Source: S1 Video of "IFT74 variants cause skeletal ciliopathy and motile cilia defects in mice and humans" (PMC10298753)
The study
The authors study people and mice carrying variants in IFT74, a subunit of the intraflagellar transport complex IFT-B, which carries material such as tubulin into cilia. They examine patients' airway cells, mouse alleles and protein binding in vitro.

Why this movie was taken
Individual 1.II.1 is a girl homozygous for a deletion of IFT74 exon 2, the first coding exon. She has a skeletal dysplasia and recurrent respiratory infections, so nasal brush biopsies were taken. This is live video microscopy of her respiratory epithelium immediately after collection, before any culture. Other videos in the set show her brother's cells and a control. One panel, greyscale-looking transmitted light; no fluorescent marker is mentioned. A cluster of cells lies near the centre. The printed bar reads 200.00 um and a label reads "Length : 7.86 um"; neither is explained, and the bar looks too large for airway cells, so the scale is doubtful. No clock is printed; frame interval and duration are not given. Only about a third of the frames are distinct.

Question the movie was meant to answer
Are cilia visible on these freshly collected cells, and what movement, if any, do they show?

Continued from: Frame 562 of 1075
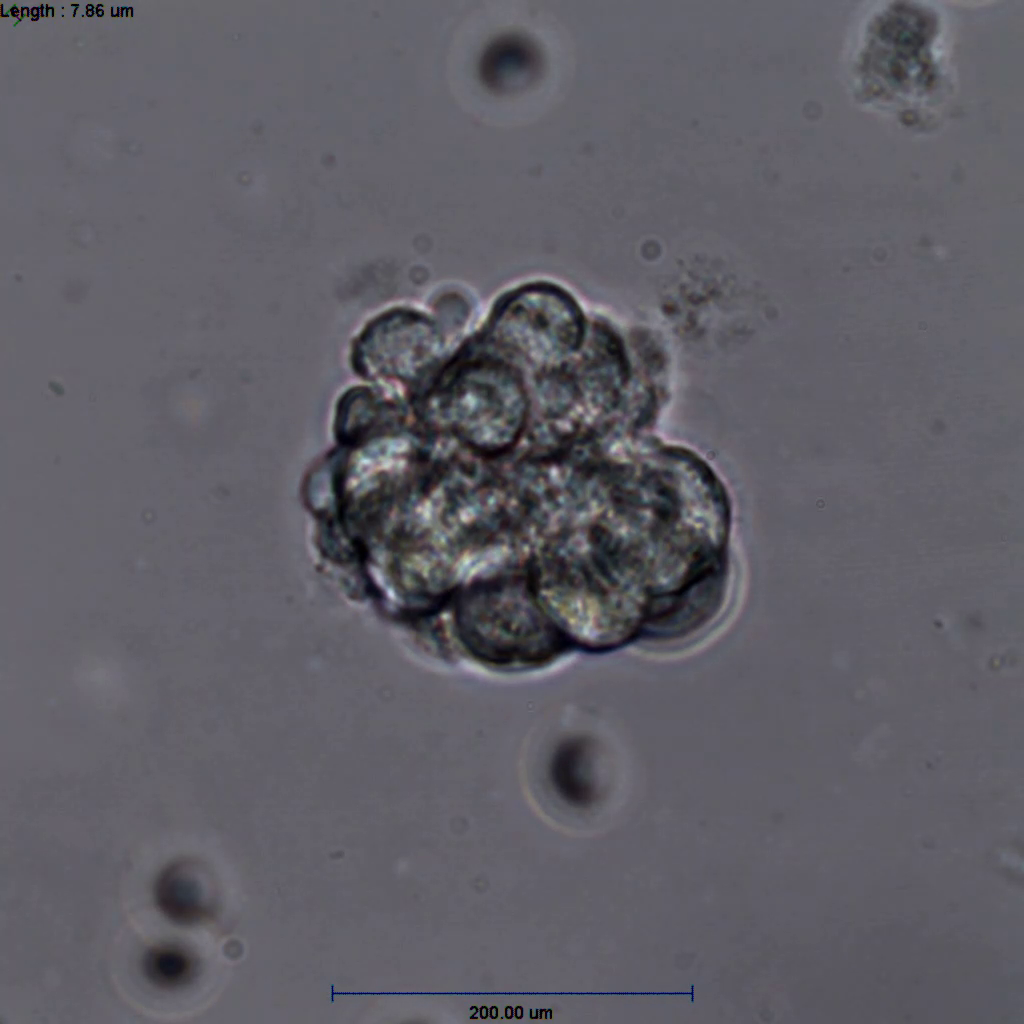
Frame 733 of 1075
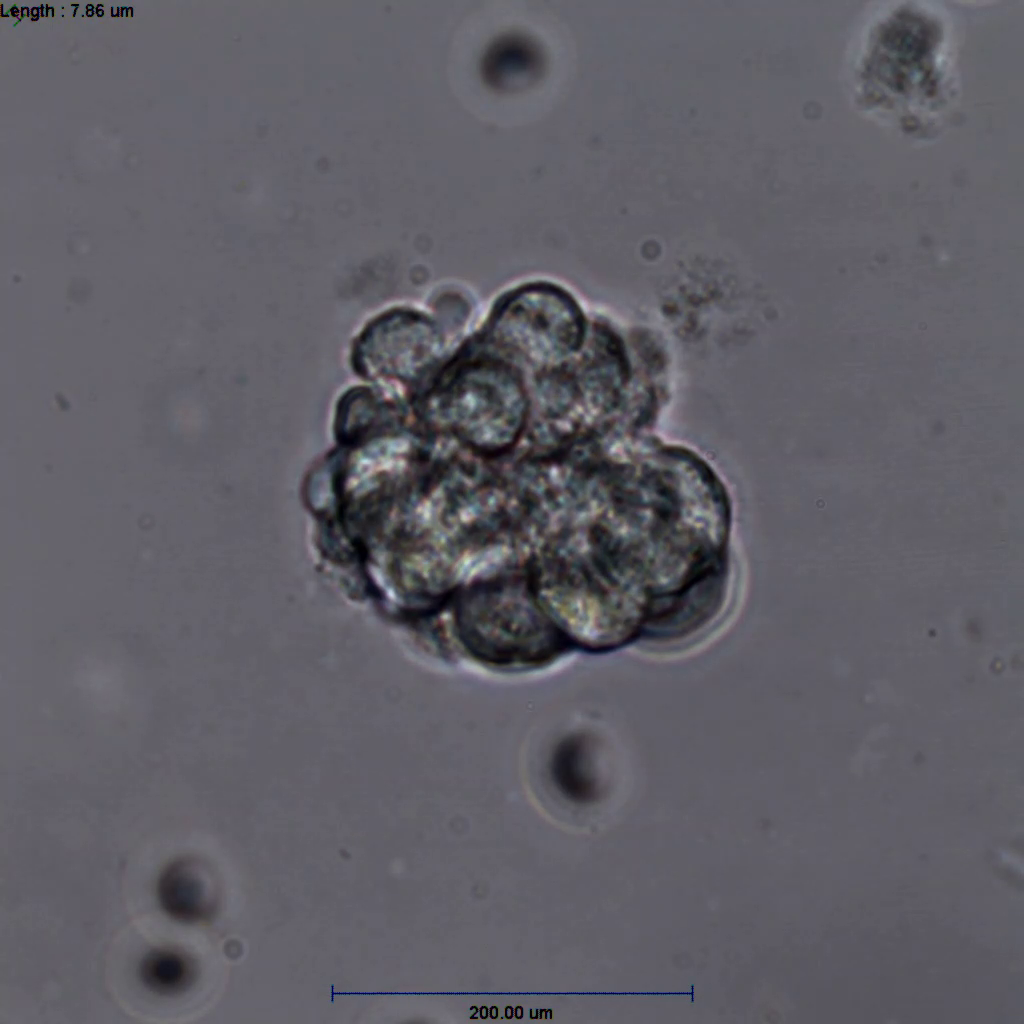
The flank cell sustains its beat, with the strands on its free border swinging at an unchanged pace, once in about eleven frames. They extend past the rim by roughly a quarter of a nearby detached cell's width, which looks short for airway cilia, although the hidden bases and doubtful scale prevent a length in micrometres. In other patients lacking the same exon, nasal cilia are short and sparse, and shortened IFT74 proteins made from later start sites probably keep some IFT-B function [PMC10586200]. Cilia that form and move, but are few and stubby, fit that picture.

The streaks among the lower cells show no rhythm and keep their course, so they are fixed structure, probably folds or overlapping borders. The other borders stay bare, the cluster has not turned, and the detached cells have barely shifted, so the strokes produce no detectable transport.

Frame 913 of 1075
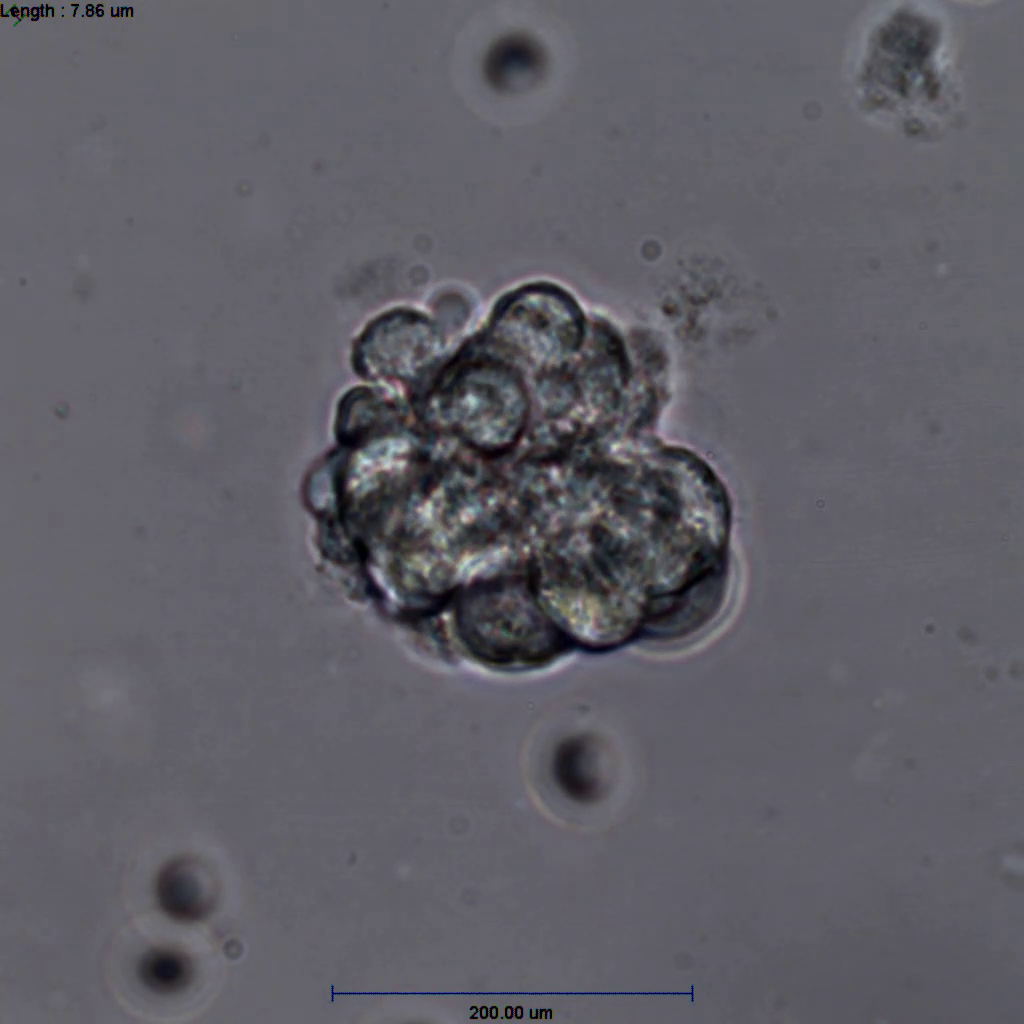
The flank cell's cilia have not run down: they swing along the same stretch of free border every ten to eleven frames, so dynein is still being fed ATP. The strokes return to the same places, which suggests anchored axonemes bending rather than loose debris stuck to the cell. As before, a true rate cannot be given, because the sparse distinct exposures could undersample a faster beat.

The activity has not spread. The other borders stay bare, and the streaks among the lower cells remain fixed. The cluster has not turned, and the detached cells have shifted only slightly, without a common direction. One weakly ciliated border is too little to stir the fluid around a cluster this size; in the nose, such an epithelium would probably clear mucus poorly, in keeping with the girl's infections, though this movie does not measure clearance.

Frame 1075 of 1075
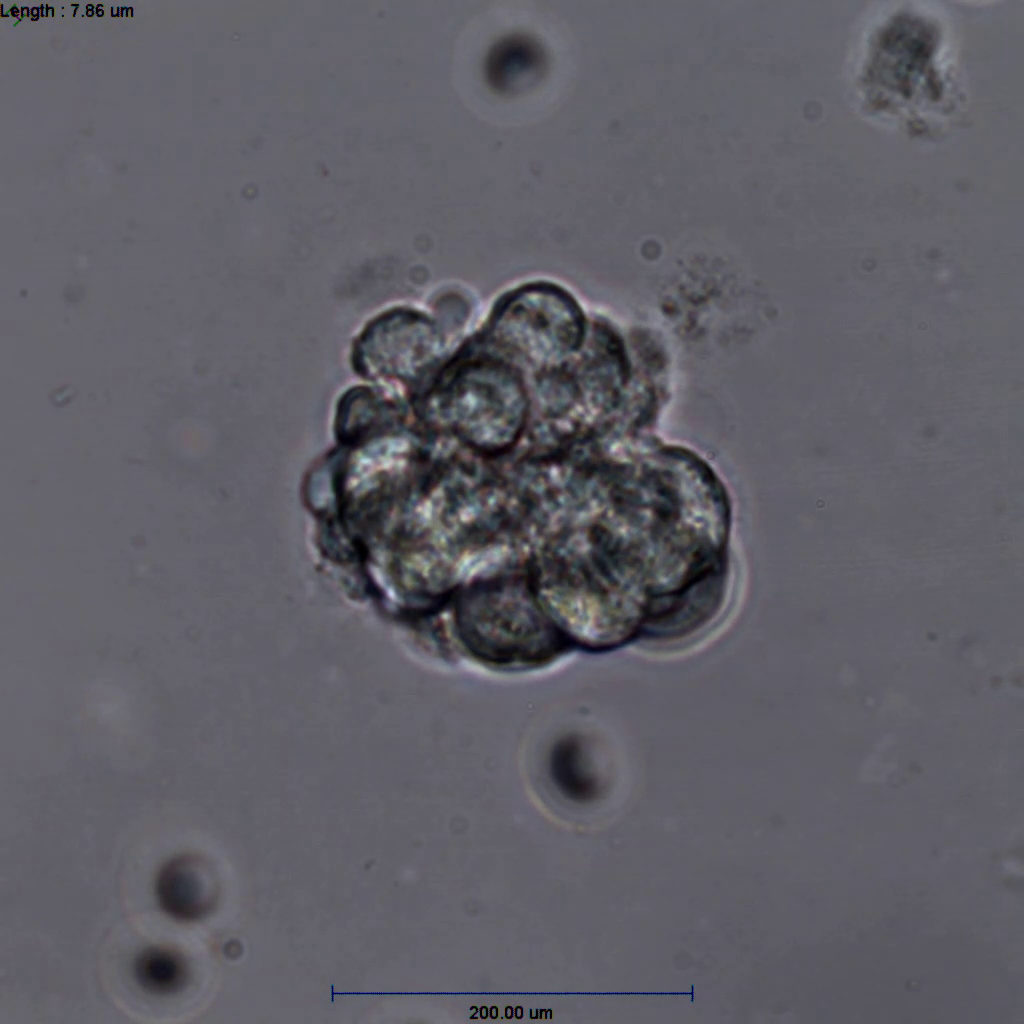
The flank cell's cilia are still beating at the end of the recording, about once in ten frames, so their pace has held. The swing shows with less contrast than at the start, by about a third; the cilia may be bending less, or the border may have drifted slightly out of focus. I still cannot follow one stroke from base to tip.

The rest of the cluster stays mechanically silent: its other visible borders are bare, the streaks among the lower cells are unchanged, it has not rotated, and the nearby detached cell has barely shifted. A small rod-like speck has turned and moved slightly, as Brownian motion and drift would allow, with no stream toward or away from the beating border.

Overall, one cell carries a few short, motile cilia and its neighbours show none. That fits an assembly defect with some IFT-B function left, but infection can also strip cilia from airway cells, and one cluster cannot separate these causes.

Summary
In healthy nasal epithelium, multiciliated cells build motile cilia with tubulin delivered by IFT, and axonemal dynein bends them to clear mucus. In this girl's brushed cluster one large rounded cell on the flank, beside a smooth pale dome, still does this weakly. Short, faint strands stand out from its free border and swing to and fro from frame 1 to 1075, about once every ten to eleven frames. The pace holds throughout, so this cell kept its dynein supplied with ATP; the contrast of the swing falls by about a third, through smaller strokes or slight defocus.

No other visible border shows this rhythm. The coarse streaks among the lower cells, which can be mistaken for a tuft, keep their shape and are probably folds. The cluster trembles by under half a pixel, in step with a distant clump; the same tremble frequencies recur in other recordings of this study, so this is vibration, and the ciliary rhythm does not follow it.

The strokes move no detectable fluid. The cluster neither turns nor travels, and the kymograph through two loose cells shows slow wandering that fits drift and Brownian motion. No time interval is given, so I quote frame numbers only.

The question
Yes: cilia are visible, but only on one border, and they beat. They are easy to miss at normal contrast; successive frames such as 7-13, 73-107 and 905-939 show the strands changing position. They look short, few and poorly coordinated: parts of the border share a rhythm but keep no clear fixed phase. By comparison, the study's control recording shows dense tufts flickering along several free borders. Only about a third of the frames are distinct, so a faster beat could be undersampled and no rate per second or waveform can be given. Cilia that are shorter, out of focus or facing away could be missed. Other patients lacking this exon have sparse, short nasal cilia and shortened IFT74 proteins [PMC10586200], which fits, but one cluster cannot show that IFT74 loss caused the scarcity here.

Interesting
Beating is confined to one cell. Cells may differ in residual IFT-B function, or this may be the only multiciliated cell with its apical surface in view. I am confident that the border oscillates and fairly confident that cilia cause it; the reason for the confinement is open. Staining brushings for acetylated tubulin, FOXJ1 and a basal-body marker would show whether the quiet cells are committed to ciliation but lack axonemes. High-speed imaging would give the true beat.

Smooth, pale domes bulge from the cluster's edge beside granular cells and barely change from frame 1 to 1075. They could be membrane blebs formed during brushing, or mucus-filled or swollen cells. I am confident they are stable but unsure what they are. A viability dye, a membrane dye and MUC5AC staining would separate these possibilities.

A small rod-like body left of the cluster tumbles, looking round from about frame 307 to 431 and elongated before and after, while drifting only about two of its own lengths. It could be a bacterium, which would be relevant to her infections, or a cell fragment. My confidence is low, because the scale is doubtful. Gram stain, culture or 16S sequencing, with tubulin staining for shed cilia, would test this.

